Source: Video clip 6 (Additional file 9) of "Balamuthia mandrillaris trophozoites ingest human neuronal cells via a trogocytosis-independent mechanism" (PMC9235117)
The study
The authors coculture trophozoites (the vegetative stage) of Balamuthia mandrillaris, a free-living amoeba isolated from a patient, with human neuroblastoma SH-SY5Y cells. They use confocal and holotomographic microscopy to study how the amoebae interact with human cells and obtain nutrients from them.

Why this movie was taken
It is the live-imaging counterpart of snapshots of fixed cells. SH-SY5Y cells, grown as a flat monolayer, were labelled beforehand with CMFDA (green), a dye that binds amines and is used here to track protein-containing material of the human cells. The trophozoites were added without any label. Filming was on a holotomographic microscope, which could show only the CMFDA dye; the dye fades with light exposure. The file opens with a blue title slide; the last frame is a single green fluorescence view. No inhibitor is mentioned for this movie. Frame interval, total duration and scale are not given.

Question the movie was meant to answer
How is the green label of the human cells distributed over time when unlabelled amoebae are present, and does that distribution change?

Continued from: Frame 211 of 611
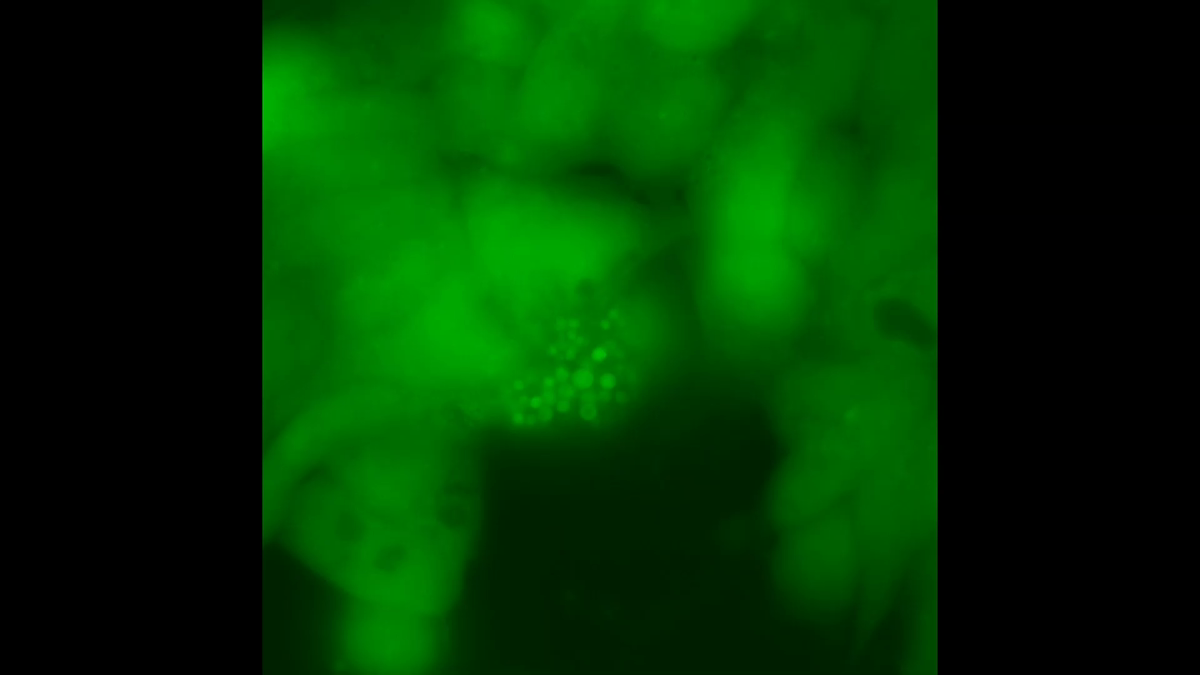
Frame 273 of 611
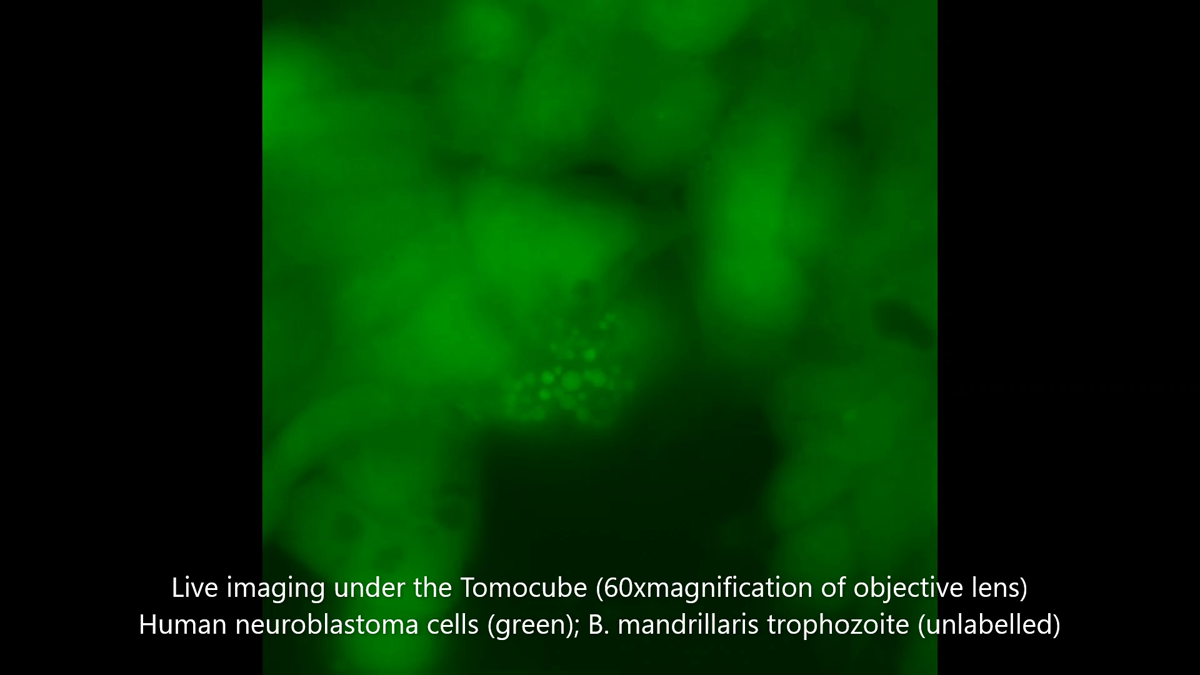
The labelled bodies beside the gap are moving as a loose group, which suggests that they share one cell's cytoplasm. The largest body shifts toward the flanking human cells by roughly half its own diameter, while smaller bodies around it change places and some of those farther from the gap become indistinct, perhaps by leaving focus. Among the gap-facing bodies a round label-poor space opens beneath the largest one, as an unlabelled vacuole swelling or moving into view would do. The surrounding human cells and the gap's border stay fixed, so stage drift cannot explain this.

Such a mix of shared drift and local reshuffling fits food vacuoles carried by cytoplasmic streaming in a trophozoite, and makes fixed blebs on a dead cell less likely. The movie's caption names one unlabelled trophozoite in this field, which supports that reading without pointing to it. Vesicle traffic inside a human cell is still possible, because the dim margin of the patch does not identify its owner and the group has not crawled away.

CMFDA fades by about 14% in human cells both near and far from the group and only slightly more in the bodies, so bleaching explains most of the loss. No human cell visibly loses a piece, so this interval shows movement of material already packaged, not a new uptake event.

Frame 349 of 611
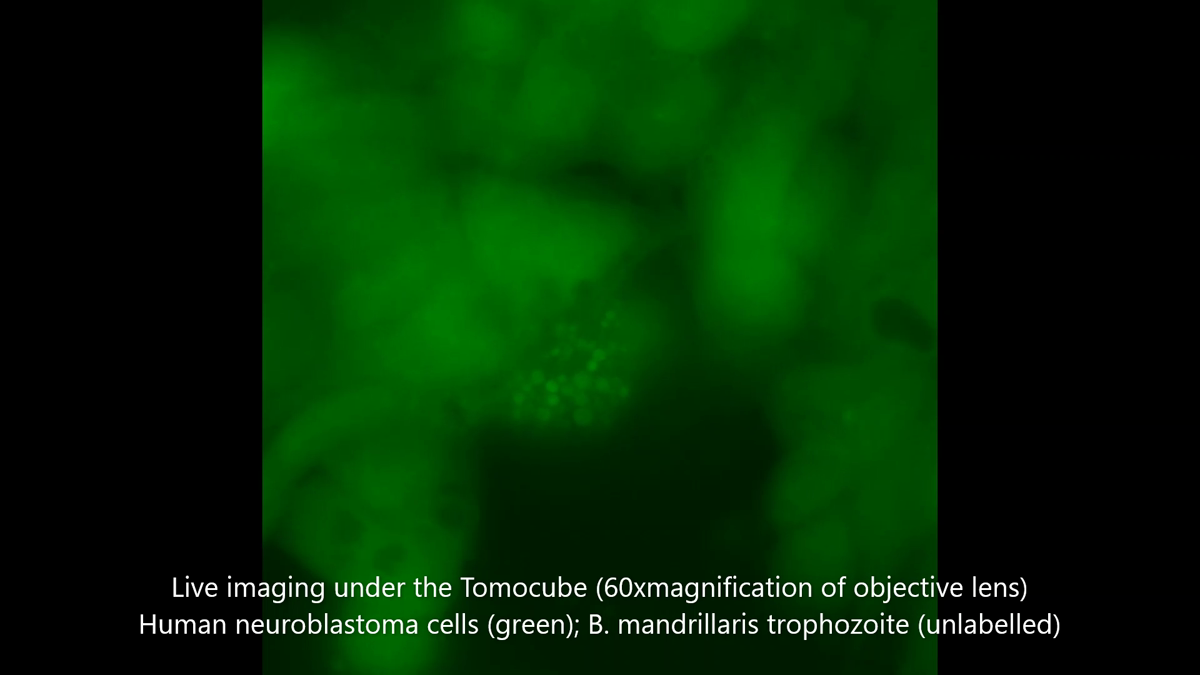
The labelled bodies keep reshuffling while staying in one group, which fits cargo stirred within a single cell's cytoplasm rather than debris stuck to the monolayer. The gap-facing bodies first reach to the patch's outer margin and then settle back without the group becoming narrower. The largest body returns toward its starting place, two bright bodies pair up above it in a short chain, and the round label-poor space among the gap-facing bodies closes as a large, dim body takes its place. A vacuole that comes and goes in this way fits a living, active cell, although movement through the focal plane would look the same. The neighbouring human cell bodies and the gap's border hold their positions, so the motion is local.

Toward the end of the interval the band of diffuse label between the group and the flanking human cells begins to dim, losing about 15% beyond the general fade. Human cells elsewhere fade evenly, so bleaching does not explain this local loss. The probable trophozoite may be drawing its edge back, or a thin human cell margin there may be losing material or detaching. No fragment is seen leaving a human cell, and no new labelled body appears in exchange, so fresh uptake remains unshown.

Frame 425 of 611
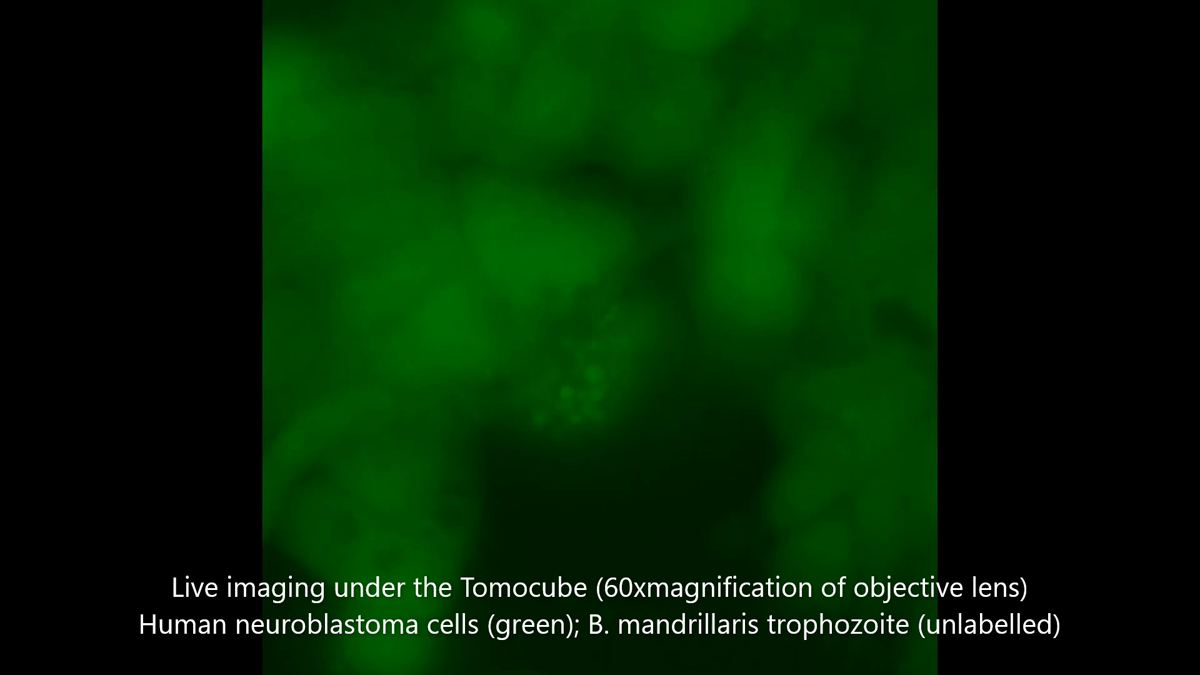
The probable trophozoite draws away from the flanking human cells and takes on a rounder shape, with its labelled bodies gathered into fewer, less distinct ones. The edge of the group nearest those cells pulls back by about the diameter of its largest body, while the margin facing the gap stays in place. The bodies along the retreating edge fade in the first half of the interval. The diffuse band that joined the group to the human cells keeps dimming beyond the general fade. This is the shape change expected if an amoeba retracts part of its body, though a human cell rounding up or losing a thin margin could also separate the two.

The distinguishable bodies fall from about thirty to about twenty, and their contrast drops by some 40% beyond bleaching, yet the mean label over the whole patch, corrected for bleaching, falls only a few percent. Most of the label therefore seems to remain in the patch but out of focus or more spread out. Acid quenching is a weaker candidate for most of the loss. Fluorescein on food particles does dim in acidic amoeba phagosomes in other work (PMC2796722), but strong quenching should have lowered the total more. The human cells stay sharp and in place, so the microscope has not simply lost focus. No body is seen bursting, fusing or being expelled, and no new uptake from a human cell is visible.

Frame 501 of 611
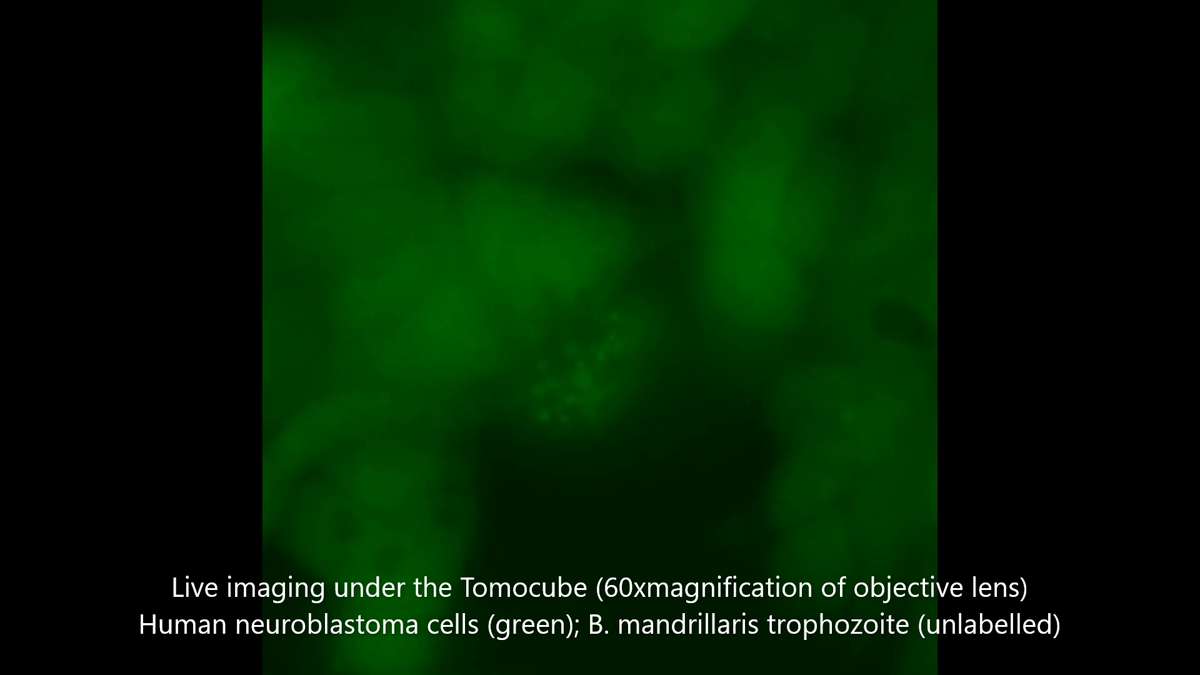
The labelled bodies become somewhat more numerous again, as though cytoplasm were carrying material back into view. The largest body persists, while smaller bodies appear around it, and a faint chain becomes distinct and extends along the patch's margin toward the human cells across the gap. The change is gradual and clearest in the second half of the interval. The surrounding human cells and the gap's border stay in place, and the edge that drew back from the flanking human cells does not return.

The bodies regain about a fifth of their contrast relative to the human cells, which keep dimming, so bleaching cannot account for the change. They have probably moved into focus as cytoplasm circulates, which fits food vacuoles streaming in a trophozoite. The recovery is partial, and the bodies remain fewer and fainter than when filming began. It weakens acid quenching as the reason for the earlier loss, at least in the chain.

Larger vacuoles dividing into smaller ones could also raise the count, but no body can be followed through a split. No fragment visibly leaves a human cell, and vesicles in a human cell remain possible.

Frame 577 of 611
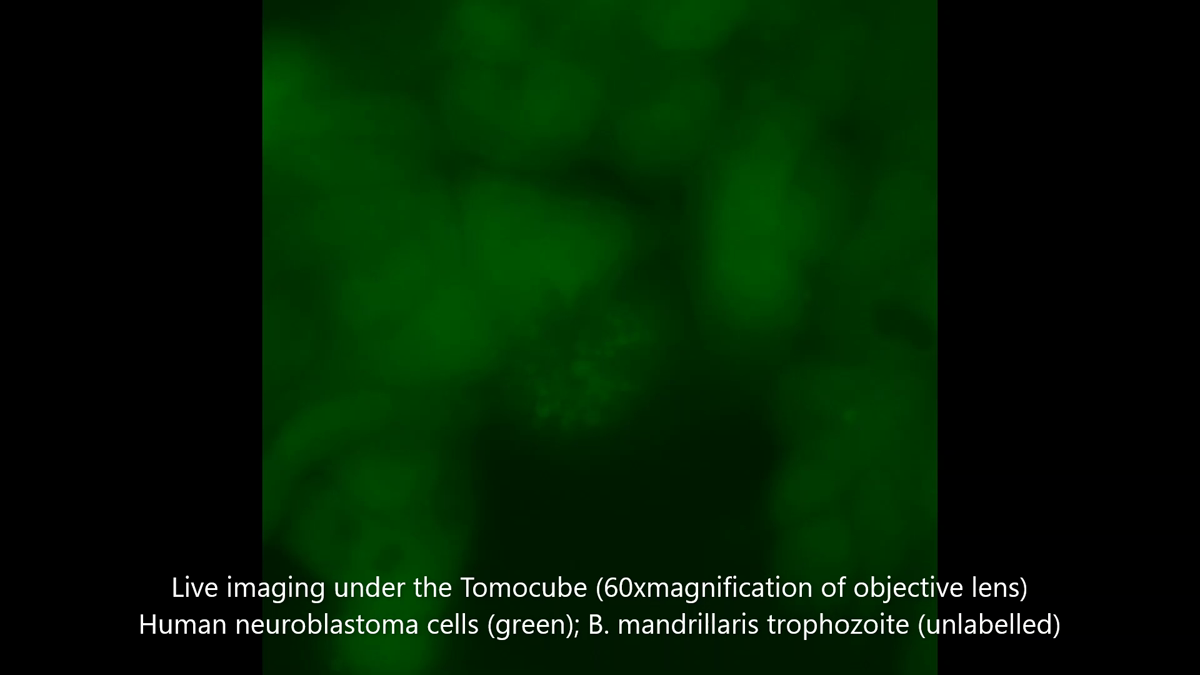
The labelled bodies stay together beside the gap but gradually lose definition. The distinct round bodies along the gap-facing edge blur into small smudges, the largest body dims, and the chain breaks into faint patches that reach farther along the patch's margin. The group neither crawls away nor scatters, which still fits food vacuoles held within one trophozoite, now separated from the flanking human cells by a widening darker cleft.

The blurring belongs to the bodies themselves. Fine structure in the human cells stays as sharp as before, so a shift of the whole focal plane is not supported. Movement of vacuoles out of the plane, breakup into smaller bodies, or spreading of their contents could each soften them. Their contrast falls by about an eighth relative to human cells, while the mean label of the patch changes by only a few percent. This fits label rearranged inside the patch better than label lost from it, and it does not show digestion. Acid quenching could still contribute to individual bodies.

No fragment leaves a human cell and no label appears in the gap, so neither fresh uptake nor expulsion is shown.

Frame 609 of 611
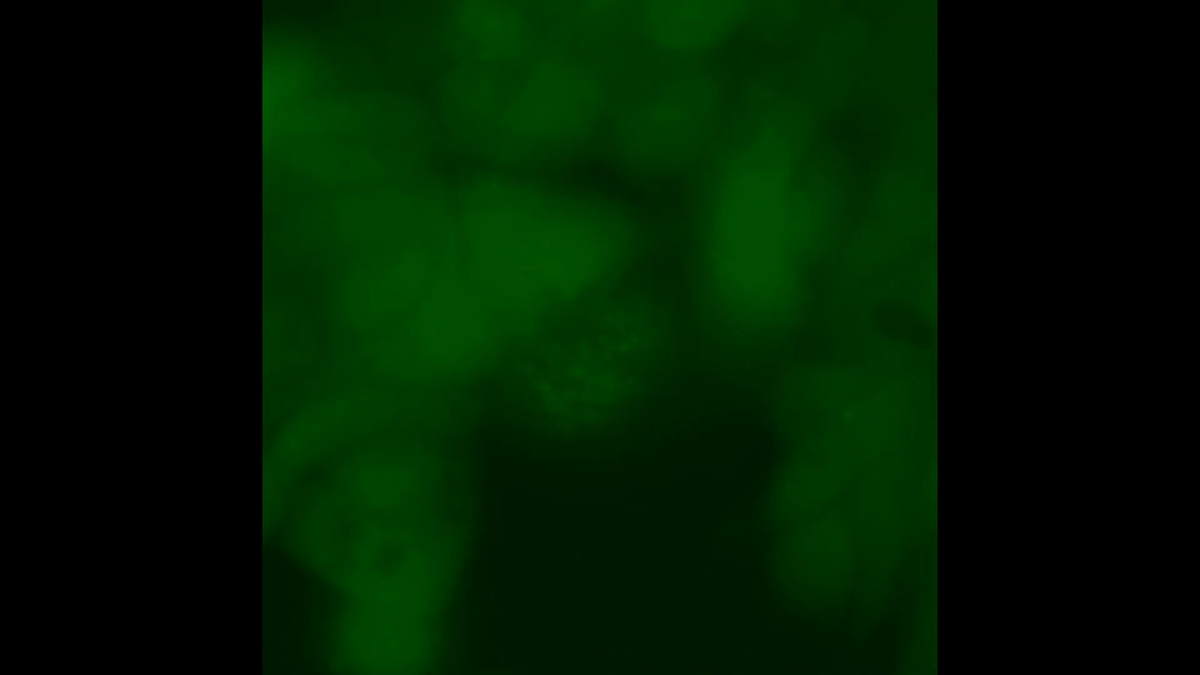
The labelled bodies end the movie as a dim, rounded patch of fine grains beside the gap, set off from the flanking human cells by a dark cleft where diffuse label had joined them. The brighter central body and the smudges along the gap-facing edge give way to smaller specks, still confined to the same patch. This fits a trophozoite that has rounded up and is retaining and stirring human material in many small food vacuoles. Fragmentation or digestion of larger vacuoles could produce finer grains too, but no body can be followed through a split, and fine detail is hard to judge in so dim a recording.

The neighbouring human cells stay sharp and keep their outlines while the bodies do not regain their earlier contrast, so the microscope's focus alone does not explain the loss. Movement of vacuoles out of focus, dispersal of label and quenching in acidic vacuoles remain possible.

Over the whole movie, human cells fade by about half, evenly and in place. Only the group and the band beside it change more: the bodies lose nearly half of their contrast beyond that fade, and the band a similar share of its label. That is consistent with an amoeba that had already ingested human material and then drew back from its neighbours, but uptake itself is not seen and no separate marker identifies the amoeba.

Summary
Balamuthia trophozoites feed on human cells, and CMFDA, loaded only into the SH-SY5Y cells, reports where human material goes. Frame numbers are the only clock, and the title occupies the file until about frame 207. When the culture appears (frame 211), human cells carry diffuse label, while beside a cell-free gap about thirty discrete labelled bodies lie within a dim, rounded patch about the size of a human cell body. These are probably food vacuoles in an unlabelled trophozoite that had fed before recording.

From frames 211 to 349 the bodies shift and reshuffle as one loose group, as cargo in streaming cytoplasm would, and a round label-poor space opens and closes among them. Neighbouring human cells stay put. From about 320 the band of diffuse label joining the patch to the flanking human cells dims beyond the general fade. Between 349 and 425 the group's edge there draws back, the patch rounds up, and fewer bodies remain distinct. They partly recover by 501, then blur by 577 and end as fine, faint grains at 609, with a dark cleft between patch and flanking cells. Human cells fade by half, evenly, mostly through bleaching, and stay sharp throughout. The patch never crawls away, and no fragment is seen leaving a human cell.

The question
The movie answers this partly. Human-cell label has two distributions from the first fluorescence image: diffuse through the monolayer, and concentrated in round bodies beside the gap (frame 211). The second changes over time: bodies rearrange locally (273, 349), thin out (425), partly return (501) and end as dim, finer grains (609). The diffuse label mainly fades in place. The exception is the band between the patch and the flanking human cells, which loses nearly half of its label beyond bleaching.

This fits human material held and moved inside a trophozoite that draws back from its neighbours. Transfer itself is not shown, because the bodies already exist at the start, no uptake event follows and no marker identifies the amoeba. A vesiculating human cell remains possible. Staying in place does not count against an amoeba: in a companion movie of this coculture, a trophozoite extends and withdraws branching arms while remaining beside the same human cells. Because human cells near and far fade equally, their dimming gives no evidence of feeding.

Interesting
1. The label sits in many small bodies of unequal size, not one cell-sized mass (211, 349). The amoeba may take human cells in pieces, as Entamoeba does when it nibbles live cells (PMC5574710), or break up larger meals. Confidence is low to moderate. Filming from first contact, with human membrane and amoeba cytoplasm labelled separately, would distinguish these.

2. The bodies lose nearly half of their contrast beyond bleaching (211 to 609), most of it between 349 and 425, yet the mean label over the patch falls only about 15%. Label may be moving out of focus or dispersing into finer vacuoles more than being quenched or lost. The partial recovery at 501 supports movement. Confidence is low to moderate. Volume imaging with a pH-insensitive reference dye and a vacuolar ATPase inhibitor would test this.

3. The only human-side region to lose label beyond bleaching is the band touching the patch (349 to 609), while human cell bodies beside it keep their outlines and label. The amoeba may be retracting from the cells, or a thin human margin may be consumed or detached without rapid lysis. Confidence is high for the local loss, low for its cause, because the movie's real duration is unknown. An amoeba membrane marker, a dye that enters only ruptured cells and an amoeba-free control would test it.

